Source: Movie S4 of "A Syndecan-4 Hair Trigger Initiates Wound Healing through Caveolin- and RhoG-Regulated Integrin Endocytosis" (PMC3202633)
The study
The authors ask how cells sense fibronectin through the receptor syndecan-4, how this affects the integrin adhesion receptors, and whether the small GTPase RhoG has a part in skin wound repair. They use cultured cells and mice lacking RhoG.

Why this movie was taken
To compare the behaviour of skin keratinocytes with and without RhoG in a scratch assay. Confluent monolayers of primary keratinocytes, isolated from neonatal mouse littermates, were scratched and filmed. Greyscale transmitted-light images, no fluorescent marker mentioned. A and C: wild-type; B and D: RhoG−/−. A (top) and B (bottom) are low power, 10 h; C (top) and D (bottom) are high power, 6 h. All at 4 frames per hour (15 min apart). The file opens with A/B and ends with C/D, so the two pairs appear to play one after the other, not as one continuous timeline. Black lines follow the gap edges in the first A/B frame; the paper does not explain them. No clock or scale bar is visible in the frames supplied.

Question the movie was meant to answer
Does loss of RhoG change how keratinocytes behave after a scratch, and if so, how?

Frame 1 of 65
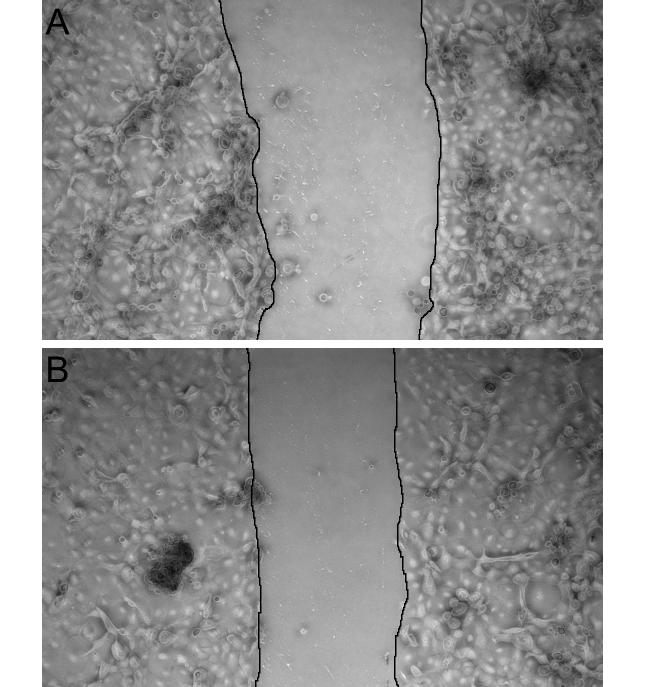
Both keratinocyte sheets have just been wounded and have not visibly begun to respond. Wild-type (A) and RhoG−/− (B) cells form confluent layers on either side of a nearly bare strip, and at this magnification their margins show no broad protrusions reaching past the black lines, which appear to mark the starting edges. Rounded cells and dark clumps lie on both layers, probably detached, dying or differentiating keratinocytes, as is common in primary cultures.

Keratinocytes normally close such a gap as a sheet. Cells that lose neighbours on one side polarise toward the space, push out actin-driven lamellipodia, and grip the matrix through integrins, while cadherin junctions let them pull the followers along. Fibronectin engages both integrins and syndecan-4. In other work, RhoG activates Rac through ELMO–DOCK [PMC11267001], and in fibroblasts syndecan-4 engagement activates RhoG, which triggers caveolar uptake of integrins [PMC4505459]. RhoG could therefore affect both protrusion and adhesion turnover.

The experiment asks whether cells lacking RhoG advance more slowly, lose direction, or move apart rather than together. The wild-type gap starts wider than the mutant one, so the fair comparison is how far each edge travels, not which gap closes first. Proliferation could add cells over 10 h, but early edge movement should mostly reflect migration and spreading.

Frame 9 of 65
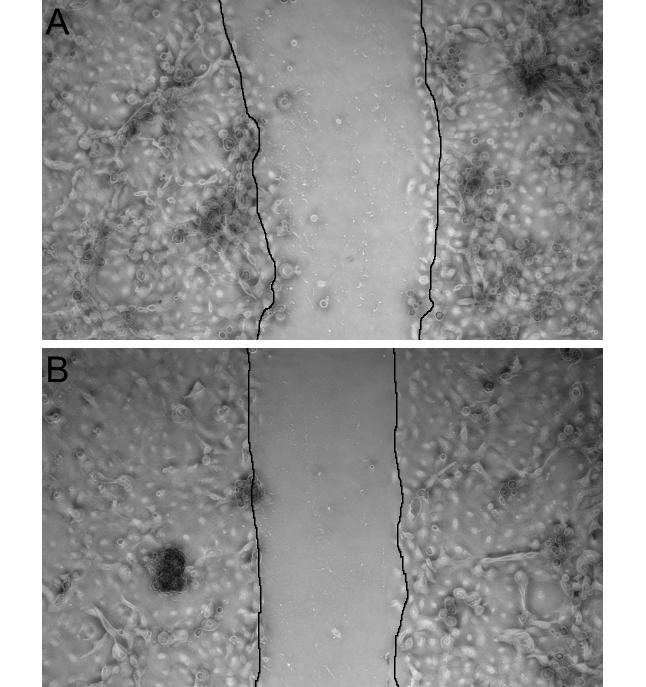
Over these first two hours the wild-type keratinocytes have begun to move into the wound, while the RhoG−/− margins have barely left their starting lines. The wild-type response builds gradually: a few cells show past the line within about the first hour, and by now one margin carries an almost continuous row of bright, partly elongated cells roughly a cell length into the gap. The opposite margin has advanced less and more patchily. A lone cell that appeared in the gap early, probably settling from the medium, stays nearly in place until the sheet comes up to it.

The lag fits the time edge cells need to polarise, protrude and build new integrin adhesions, with junctions probably keeping the front together. In the mutant, weaker Rac1 activation or slower adhesion turnover could delay this, but the difference is still small, and unequal cell density or scratch damage could also cause it.

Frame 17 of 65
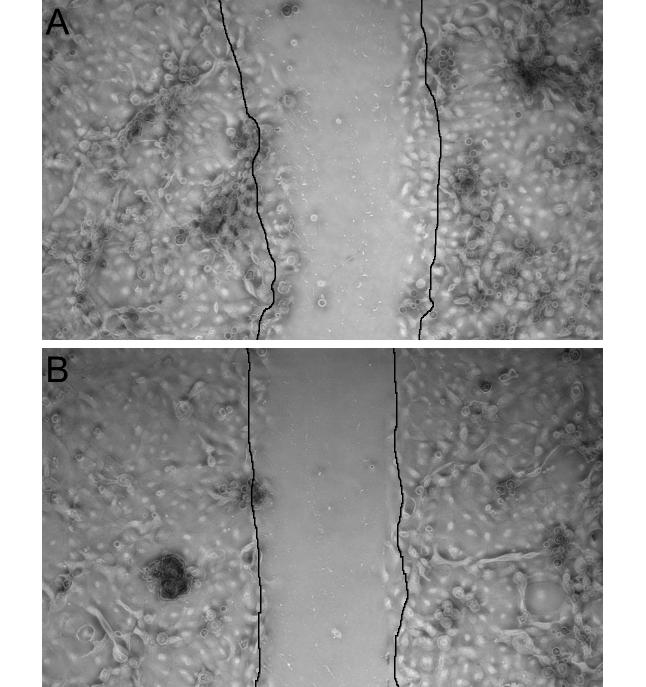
The wild-type keratinocytes are now advancing as a sheet several cells deep, while most of the RhoG−/− edge has only begun to creep forward. In A, one margin has grown from a single row to about two or three rows beyond its line by 4 h, and the opposite margin is following more unevenly. The new rows stay continuous with the layer behind, so submarginal cells are moving too, probably pulled through junctions and crawling on their own protrusions. Spreading of the front row alone would not explain this depth.

In B, a thin, patchy fringe lies past the lines, with a few cells of one stretch already a little over a cell width out. Cells about three rows behind the mutant edges have moved toward the wound roughly three-quarters as far as wild-type followers, so motility and orientation to the wound are not abolished. The deficit is larger at the front itself, perhaps from poor Rac1-driven protrusion or slow adhesion turnover. Through its middle, the wild-type gap is now narrower than the mutant's, despite starting wider. Slightly sparser packing in the mutant layer could still contribute.

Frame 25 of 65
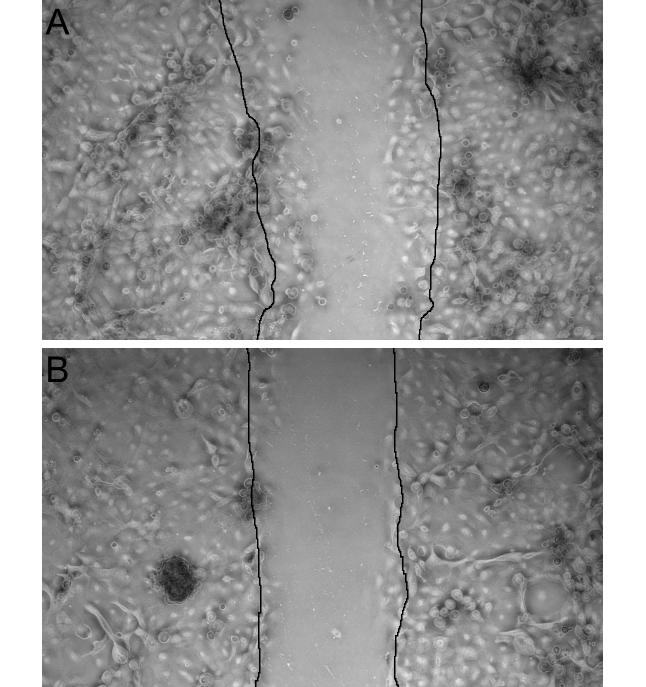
The wild-type keratinocytes keep closing the wound from both sides. The slower margin, which has been moving since the first two hours at about three-quarters of the other's pace, is now several cells deep past its line and is reaching the rounded cells that had stayed nearly still in the gap, while the opposite sheet keeps moving and remains continuous with its followers. Wild-type cells near the front look flatter and more widely spaced than at 4 h, so spreading probably adds to crawling.

Most of the RhoG−/− edge gains little over the same two hours and still carries only a narrow fringe, leaving the mutant gap clearly the wider one despite its head start. One stretch of a mutant margin differs: its leading cells continue outward to about two cell widths past the line, well apart from one another, while the edge beside them, next to a dark clump, stays almost in place. A longer start-up lag alone now explains the mutant edge less well; slow and uneven net advance fits better. That could reflect weak Rac1-driven protrusion, poor adhesion turnover or lost direction, which cannot be separated at this magnification. The mutant layer's slightly sparser packing remains an alternative.

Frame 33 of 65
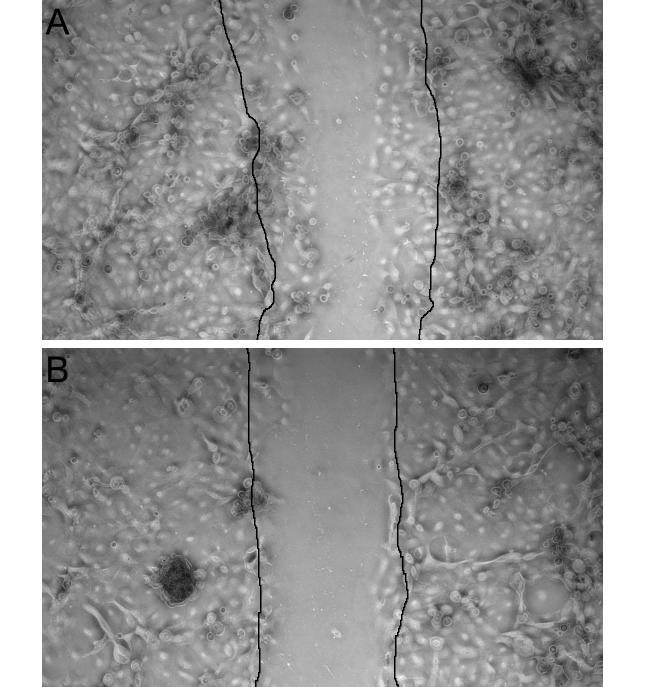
The wild-type sheet keeps closing the wound at a steady pace, with no sign of stalling at 8 h. Both margins gain roughly another cell width as small steps, and the rows behind the front stay populated. Followers are therefore still feeding the advance, while the more open spacing near the front suggests that cells are also spreading. A rounded cell in the gap barely moves as the opposing front comes up to it, so the sheet is crawling past it and the field is not drifting.

Most of the RhoG−/− margin creeps only slightly, and on average each edge has covered under half the wild-type distance. The advance is strongly local: on one side a few widely spaced cells lead a thin, curved front more than two cell widths out, while beside them a clump at the edge extends short processes without carrying its neighbours forward. At the other edge, elongated cells lie along part of the margin instead of pointing into the gap. This hints that some mutant cells protrude or elongate without directed advance, perhaps through poorly localised Rac1 activity. Those cells could also be contaminating fibroblasts, and the slightly sparser mutant layer remains a confound.

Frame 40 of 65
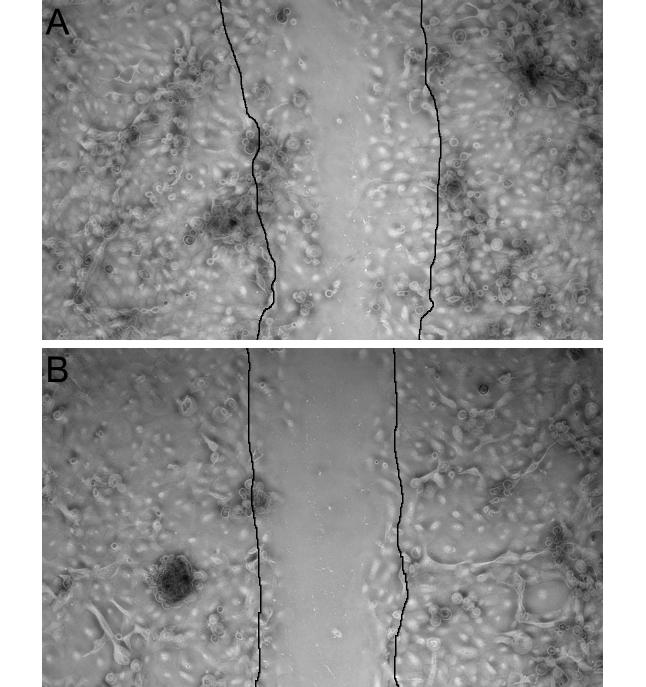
The wild-type sheets have kept advancing almost to the end of this 10 h sequence, closing most of the wound without yet meeting. By about 9.75 h only a narrow strip, about a fifth of the starting width, separates the two fronts. Cells behind each front are flatter and more loosely packed but still continuous, so the advance probably combines crawling with spreading. There is no clear slowdown, as expected before contact inhibition, when opposing cells touch and form junctions.

The RhoG−/− sheets also gain a little, yet on average each edge has moved only about a third to a half as far, and roughly half of their gap is still open despite starting narrower. Some mutant stretches now stand two to three cell widths past their line, approaching the slower wild-type margin, while others between them have barely advanced. The elongated cells along one mutant margin flatten but mostly stay aligned with it, and that stretch trails the compact cells next to it. Slow, persistent but poorly coordinated advance fits, with weak Rac1 activation or poor adhesion turnover both possible. Aligned cells may be a cause or a result of the local stall, and slightly lower cell density remains a confound.

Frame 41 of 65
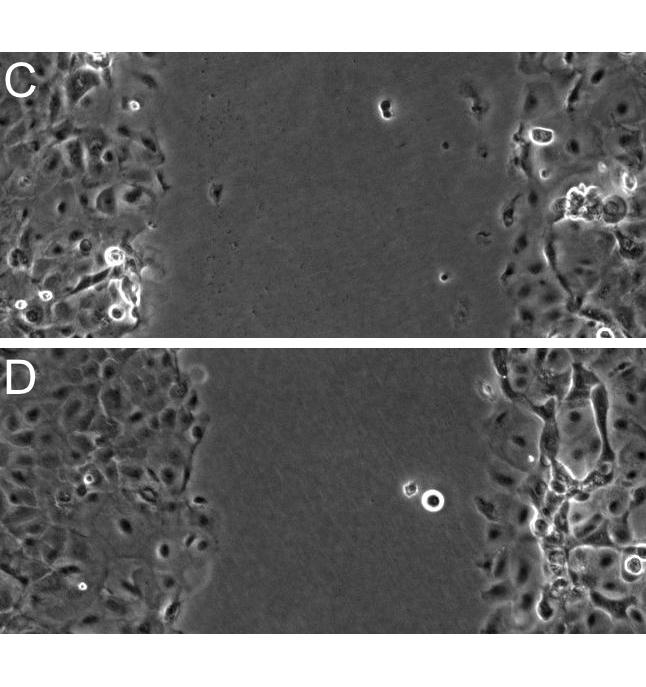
These keratinocytes are at the start of a separate wound response: the movie has switched to the high-power pair, so the wide gaps are new fields and the earlier sheets have not retreated. Phase contrast now resolves single cells. Wild-type (C) and RhoG−/− (D) layers both end in flat, polygonal cells with dark nuclei, and neither front has broad, spread protrusions. Pale, rounded flaps or blisters lie at parts of the margin in both genotypes, in the wild-type beside a cluster of bright, rounded cells. They are more likely membrane damaged or lifted by the scratch than early lamellae. The wild-type gap again starts wider.

On one side the mutant cells form a tightly packed cobblestone sheet, so RhoG is not needed to build a cohesive layer, and low density looks less likely as a general explanation, though it could still apply in B. The long, bright-edged cells on D's other side look unlike the flat keratinocytes and are probably fibroblasts or other contaminants, or differentiating cells lying higher than the rest. A few slender, bright-edged cells lie in the wild-type layer too, so they are not unique to the mutant. What can now be tested is whether mutant edge cells fail to form lamellae, or form them but gain little ground.

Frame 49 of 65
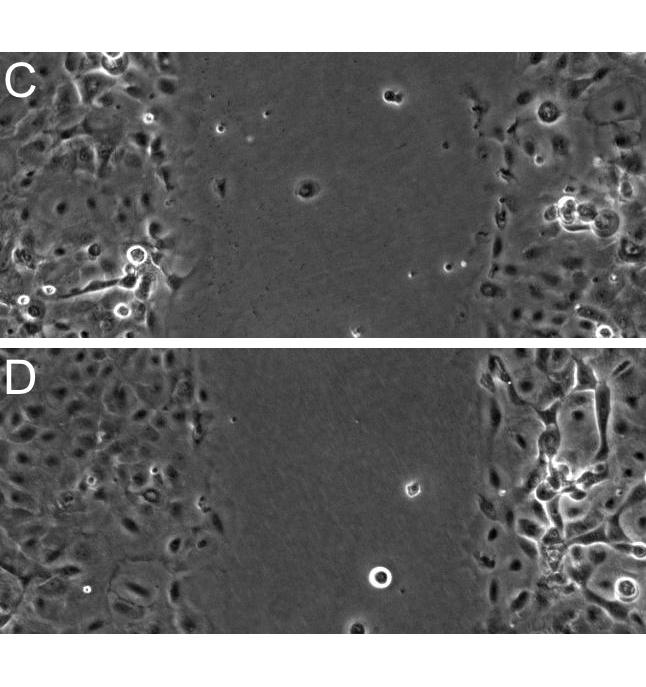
Both keratinocyte sheets are still in the slow start-up phase 2 h into this sequence, but the wild-type cells have begun gaining ground and the RhoG−/− cells mostly have not. Wild-type edge cells on both sides have shifted inward by up to about a cell width. Late in the interval one spreads a broad, fan-shaped front into the gap, probably a Rac1-driven lamellipodium gripping new matrix through integrins. A compact single cell settles in the wild-type gap within the first 15 min, but it neither spreads nor moves.

On the mutant's densely packed side the front edges forward only slightly. The pale rounded flaps there are gone within 15 min, too brief for a working lamella and consistent with damaged or lifted membrane left by the scratch. The opposite mutant margin hardly moves, although the bright-edged cells behind it rearrange and extend. Those probable contaminants are motile but lie behind the front, so they explain little of the edge cells' behaviour.

Nuclei come to lie along the margin in both genotypes, perhaps beneath a contractile edge or a scratch groove, so that alignment is not a RhoG-specific loss of direction.

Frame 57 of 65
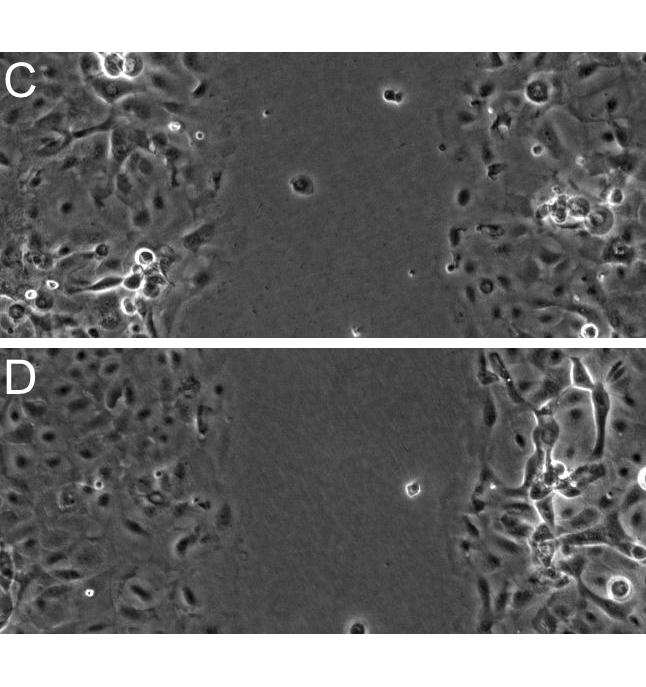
The wild-type keratinocytes have moved from start-up into active sheet advance. On both sides edge nuclei have shifted inward by up to one or two cell widths, and broad, thin lamellae lead parts of the front. Nuclei and cell bodies follow these lamellae, so the protrusions are gaining lasting adhesion and turning into body movement. The opposite wild-type margin loses its neat row of nuclei as cells move out at different speeds. The compact cell that settled in the gap shifts only slightly, so the field is not drifting and the sheets really are advancing. Because that cell has never spread, it says little about how a healthy single keratinocyte would move.

The RhoG−/− cells now advance too, but less and unevenly. The densely packed side creeps forward behind a faint, thin fringe. Opposite, a local group pushes out a short lobe while the edge above it stays almost fixed. Mutant cells can therefore protrude and move. The weakness is probably in sustaining Rac1-driven protrusion or renewing adhesions, though the bright-edged cells behind that side might also hold it back.

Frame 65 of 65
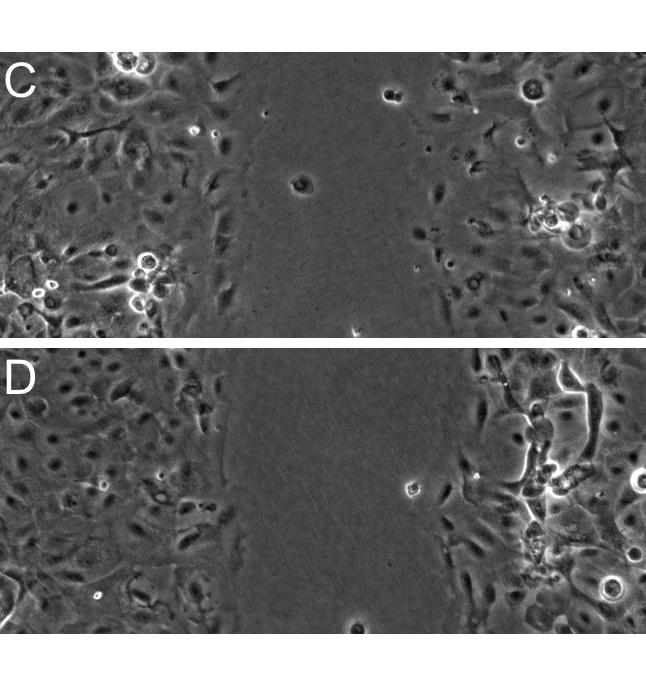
The wild-type keratinocytes keep advancing on both sides through the last two hours, while the RhoG−/− response has become strikingly uneven. Wild-type edge nuclei travel roughly another cell width behind thin lamellae, and the cells behind stay spread and continuous, so protrusion is still being converted into sheet movement. Neither wound closes, but the wild-type gap is now the narrower despite starting wider.

On the mutant's densely packed side, edge nuclei hardly move and along most of the margin the faint fringe gains almost no ground, so that edge has nearly stalled. The fringe does not collapse, however, and toward one end a thinly spread cell moves up into it, so the mutant protrusion holds but is rarely filled by cell bodies. Opposite, the local lobe broadens and its slender cells advance at close to wild-type pace, while the edge above it creeps. That weakens my suggestion that the bright-edged cells hold the front back: the side near them moves better, and they could even help it.

Keratinocytes without RhoG can therefore crawl, but their margins do so less consistently. Poorly sustained Rac1 activity or adhesion renewal would fit; neither is measured here, and this is one field per genotype at each magnification.

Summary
Skin keratinocytes close a scratch as a sheet. Edge cells polarise, protrude lamellipodia and grip matrix through integrins, while followers crawl and are probably pulled through cell junctions. At low power, both wild-type margins were moving within 2 h, the slower at about three-quarters of the other's pace. The faster one was two or three rows deep by 4 h. Both kept a steady pace until about 9.75 h, leaving roughly a fifth of the gap open. Front cells became more widely spaced, so spreading probably added to crawling. RhoG−/− sheets stayed largely cohesive but advanced slowly, covering on average a third to a half of the wild-type distance and leaving about half their gap open. Their advance was uneven: a few stretches went two to three cell widths out while neighbouring edge barely moved.

In the separate high-power sequence, both genotypes were slow to start. Wild-type edges gained up to a cell width by 2 h, then advanced behind broad lamellae to 6 h. One mutant margin nearly stalled behind a thin fringe, while part of the other formed an advancing lobe. Loss of RhoG could weaken Rac1-driven protrusion or integrin turnover, but neither was measured.

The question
Yes: in these fields, RhoG−/− keratinocytes advance less and more unevenly, without losing motility or overall sheet cohesion. Frames 1, 17 and 40 show this best: the wild-type gap starts wider yet ends much narrower, and edge travel from the black lines gives the same ranking. Frames 41, 49, 57 and 65 support it with a deficit of similar size, mutant edges travelling about 40% as far as wild-type ones, although one mutant region moves almost normally. A persistent loss of direction is not established. The movie answers "whether" clearly for these fields, but "how" only partly. It has one field per genotype at each magnification, slightly lower cell density in the low-power mutant field, probable contaminating cells, and no rescue or molecular readout.

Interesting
1. The mutant lobe advances on the side with bright-edged, fibroblast-like cells, while the cobblestone side nearly stalls (frames 49–65). Those cells might supply matrix or growth factors that partly bypass RhoG. Low confidence, from one field, and a few similar cells lie in the wild-type layer. Test with purified keratinocytes, defined fibroblast co-culture, and fibronectin or conditioned medium.

2. At low power the mutant deficit is larger at the edge than behind it. By 4 h (frame 17) cells about three rows back have moved toward the wound roughly three-quarters as far as wild-type followers, falling to about 60% by frame 40, while the edges cover about 40% of the wild-type distance. RhoG may matter most for front-row protrusion or adhesion renewal. Moderate confidence in the pattern, low in the cause. Test by tracking labelled nuclei row by row and mixing mutant and wild-type cells at the front.

3. A dark mutant clump becomes rounder and about 15% smaller in outline, mostly by frame 29, and is carried about one cell width, mainly parallel to the wound. Cell adhesion and actomyosin tension may persist without RhoG, though dying or differentiating material could also contract. Moderate confidence in the change, low in the cause. Test with viability dyes, E-cadherin staining and myosin inhibition in both genotypes.

